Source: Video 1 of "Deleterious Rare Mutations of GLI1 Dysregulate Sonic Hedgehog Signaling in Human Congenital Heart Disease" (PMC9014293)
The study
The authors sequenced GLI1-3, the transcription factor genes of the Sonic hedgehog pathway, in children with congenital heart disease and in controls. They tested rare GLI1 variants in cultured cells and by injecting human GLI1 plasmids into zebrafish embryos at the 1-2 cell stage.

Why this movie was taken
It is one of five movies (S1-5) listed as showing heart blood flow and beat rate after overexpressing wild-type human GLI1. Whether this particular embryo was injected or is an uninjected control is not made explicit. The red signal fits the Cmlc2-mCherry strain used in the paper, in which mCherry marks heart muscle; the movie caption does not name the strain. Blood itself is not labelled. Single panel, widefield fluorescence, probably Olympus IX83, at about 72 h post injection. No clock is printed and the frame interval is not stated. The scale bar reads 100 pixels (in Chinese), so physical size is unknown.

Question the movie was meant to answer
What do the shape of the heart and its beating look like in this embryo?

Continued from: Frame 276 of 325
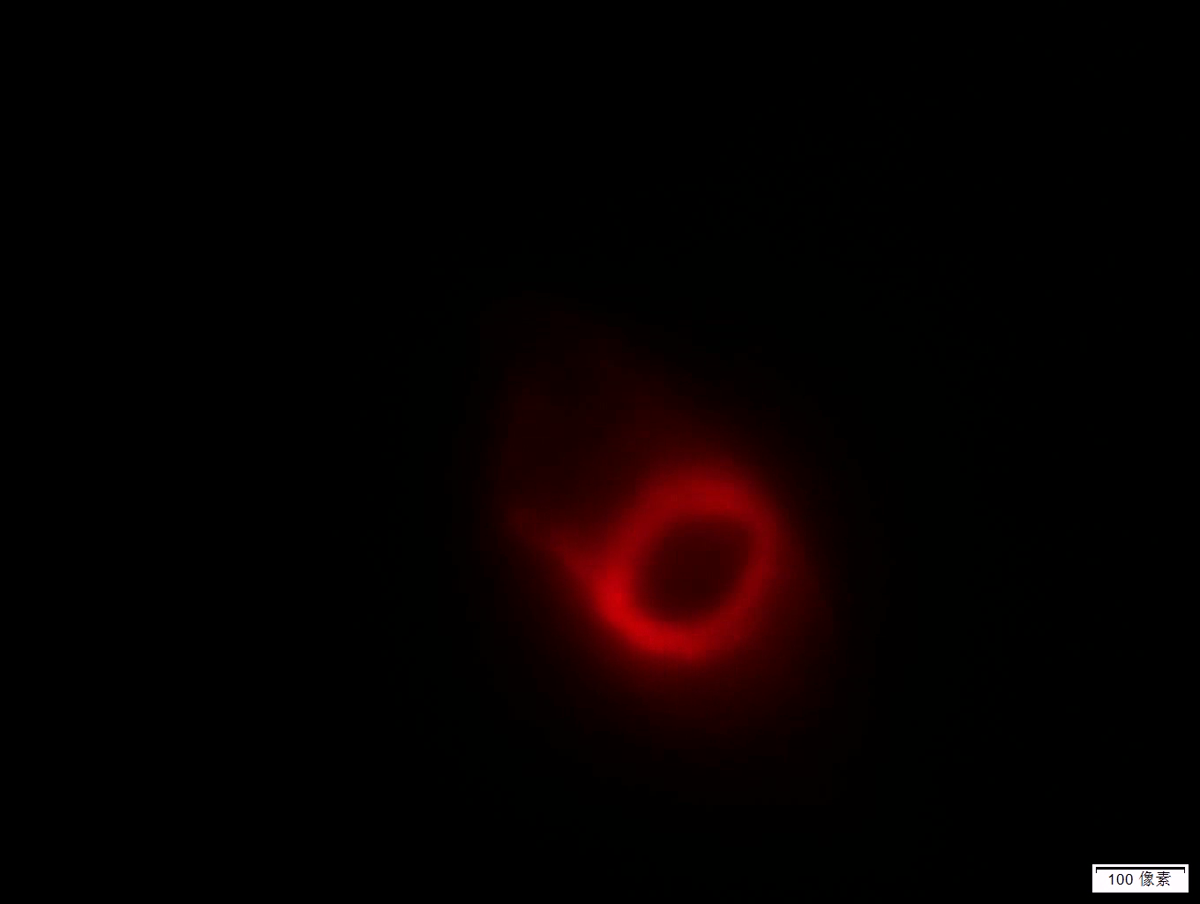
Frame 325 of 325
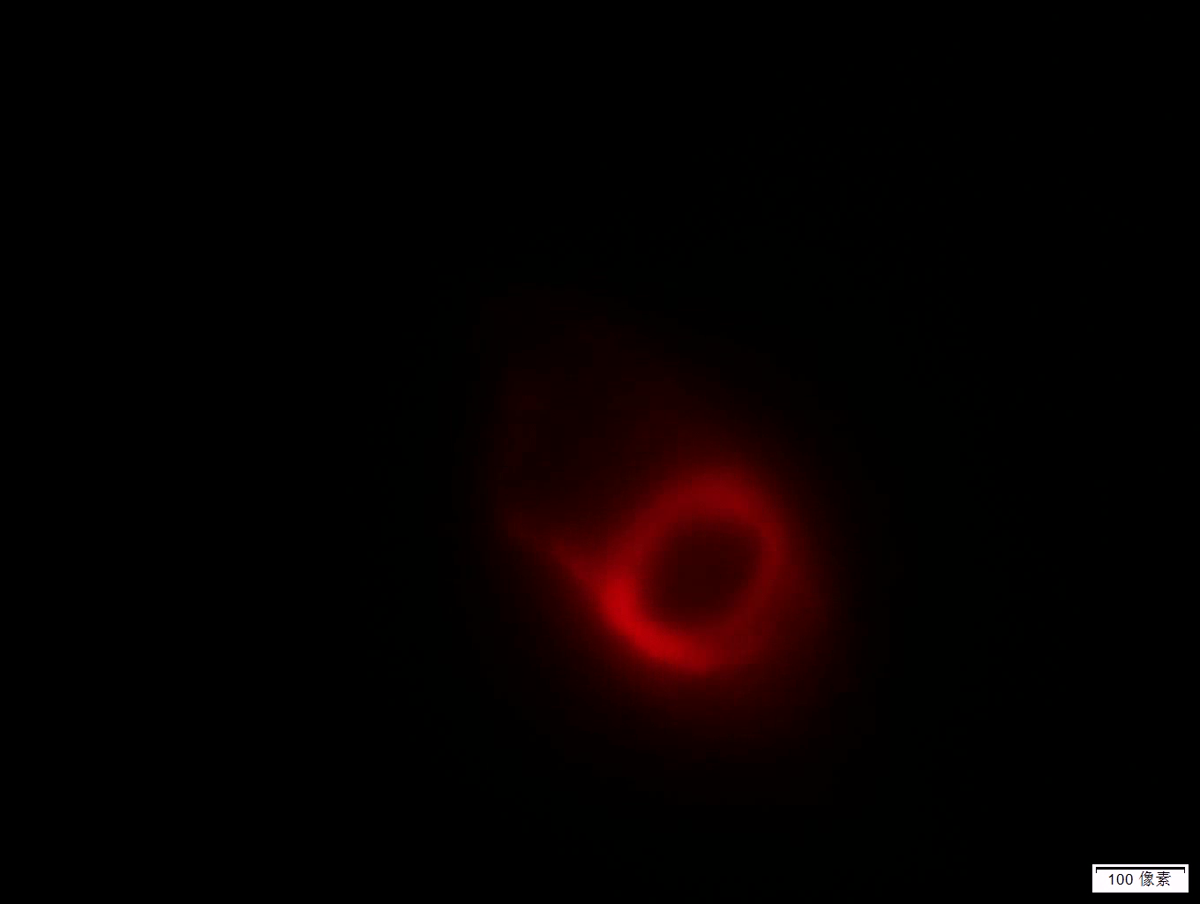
The ventricle ends the recording in another contraction, still beating strongly and at the same rhythm of about 5.5 frames per beat. From a thick, even ring it enlarges over two steps while its wall thins and dims, then narrows in one step to nearly the size in the last note. The ring that seems to hold for three frames is one repeated image, so the ventricle does not pause there. The far wall is again diffuse just after narrowing, as in the previous beat, so this lag recurs; tilt and focus blur could repeat with each beat, so it does not prove uneven excitation.

That even ring has a rounder, larger lumen than the newly contracted chamber, so it is probably a ventricle already partly relaxed, and the later enlargement continues its filling. In normal zebrafish, end-diastolic volume depends largely on atrial contraction [PMC8771564], but in this turned view the atrium is too faint to time.

Overall, this heart keeps two joined chambers, a regular beat and strong ventricular contraction to the end, without visible dilation or failure. The movie's caption calls it Normal. Beats per minute and blood flow cannot be measured without a time scale and labelled blood, and whether the embryo carried GLI1 is not stated.

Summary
In this roughly three-day embryo, the heart works as a two-chambered muscle pump, with a broad, weakly labelled probable atrium joined to a thicker-walled probable ventricle. The ventricle fills into a long, thin-walled chamber (frame 5), shortens into a thick ring around a smaller lumen (frame 60), and is reopening at frame 223. Its projected outline falls by about a third in each beat. The beat recurs every 5.5 frames, giving about 59 beats, with no long arrest and only small drift. The atrium moves first: in the clear view before the heart turned, its outer border draws in about a fifth of a beat before the ventricular tip, and it begins to widen while the ventricle is still contracted. The ventricle reopens faster than it narrows in that view. Around frames 226–239 the embryo or heart probably rolled, showing another side of the heart. The rhythm continued through this and the heart settled slightly turned, which explains the fainter atrium at frames 276 and 325. The ventricle was still contracting vigorously at the end, without progressive dilation.

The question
The movie answers much of it. The heart has two joined chambers, a strong and regular ventricular beat, and contraction in atrium-then-ventricle order. Beats per minute remain unknown because no clock is given. In each run of ten frames about two images are missing and one image is shown three times, so sudden jumps and apparent holds there are not biology. Looping and the valve region stay unclear because the chambers overlap in widefield. Blood flow is unlabelled, so ejection is only inferred. The caption calls this movie Normal and the other four Abnormal. Those four hearts move much less: their signal varies by about 8–17% over time against 33% here. One has a greatly enlarged thin-walled chamber and another lies as a nearly straight tube. Orientation and focus differ among them, so these figures are only a rough guide. Without a stated treatment for this embryo, the movie cannot say whether it is an uninjected control or an injected embryo without a defect.

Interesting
The atrial lead is small, about one frame, and seen only by comparing many beats or by catching a step such as frames 5–6. Both atrial borders move together while the ventricular tip is still extended, so simple displacement is unlikely. Confidence in the order is good, but in the exact delay only moderate. Calcium or voltage imaging with light-sheet microscopy would measure it.

The ventricle narrows gradually and reopens quickly. Elastic recoil, fast relaxation or movement of the whole heart could each contribute, and after the heart turned the two limbs looked more alike. Faster timestamped imaging of wall motion in three dimensions would separate these.

One ventricular flank stays strongly labelled even at fullest filling (frame 5), while the opposite wall thins. That muscle may be thicker or stretch less, or be seen edge-on. The asymmetry is clear, its cause uncertain; three-dimensional wall and strain maps in injected and control siblings would distinguish these.

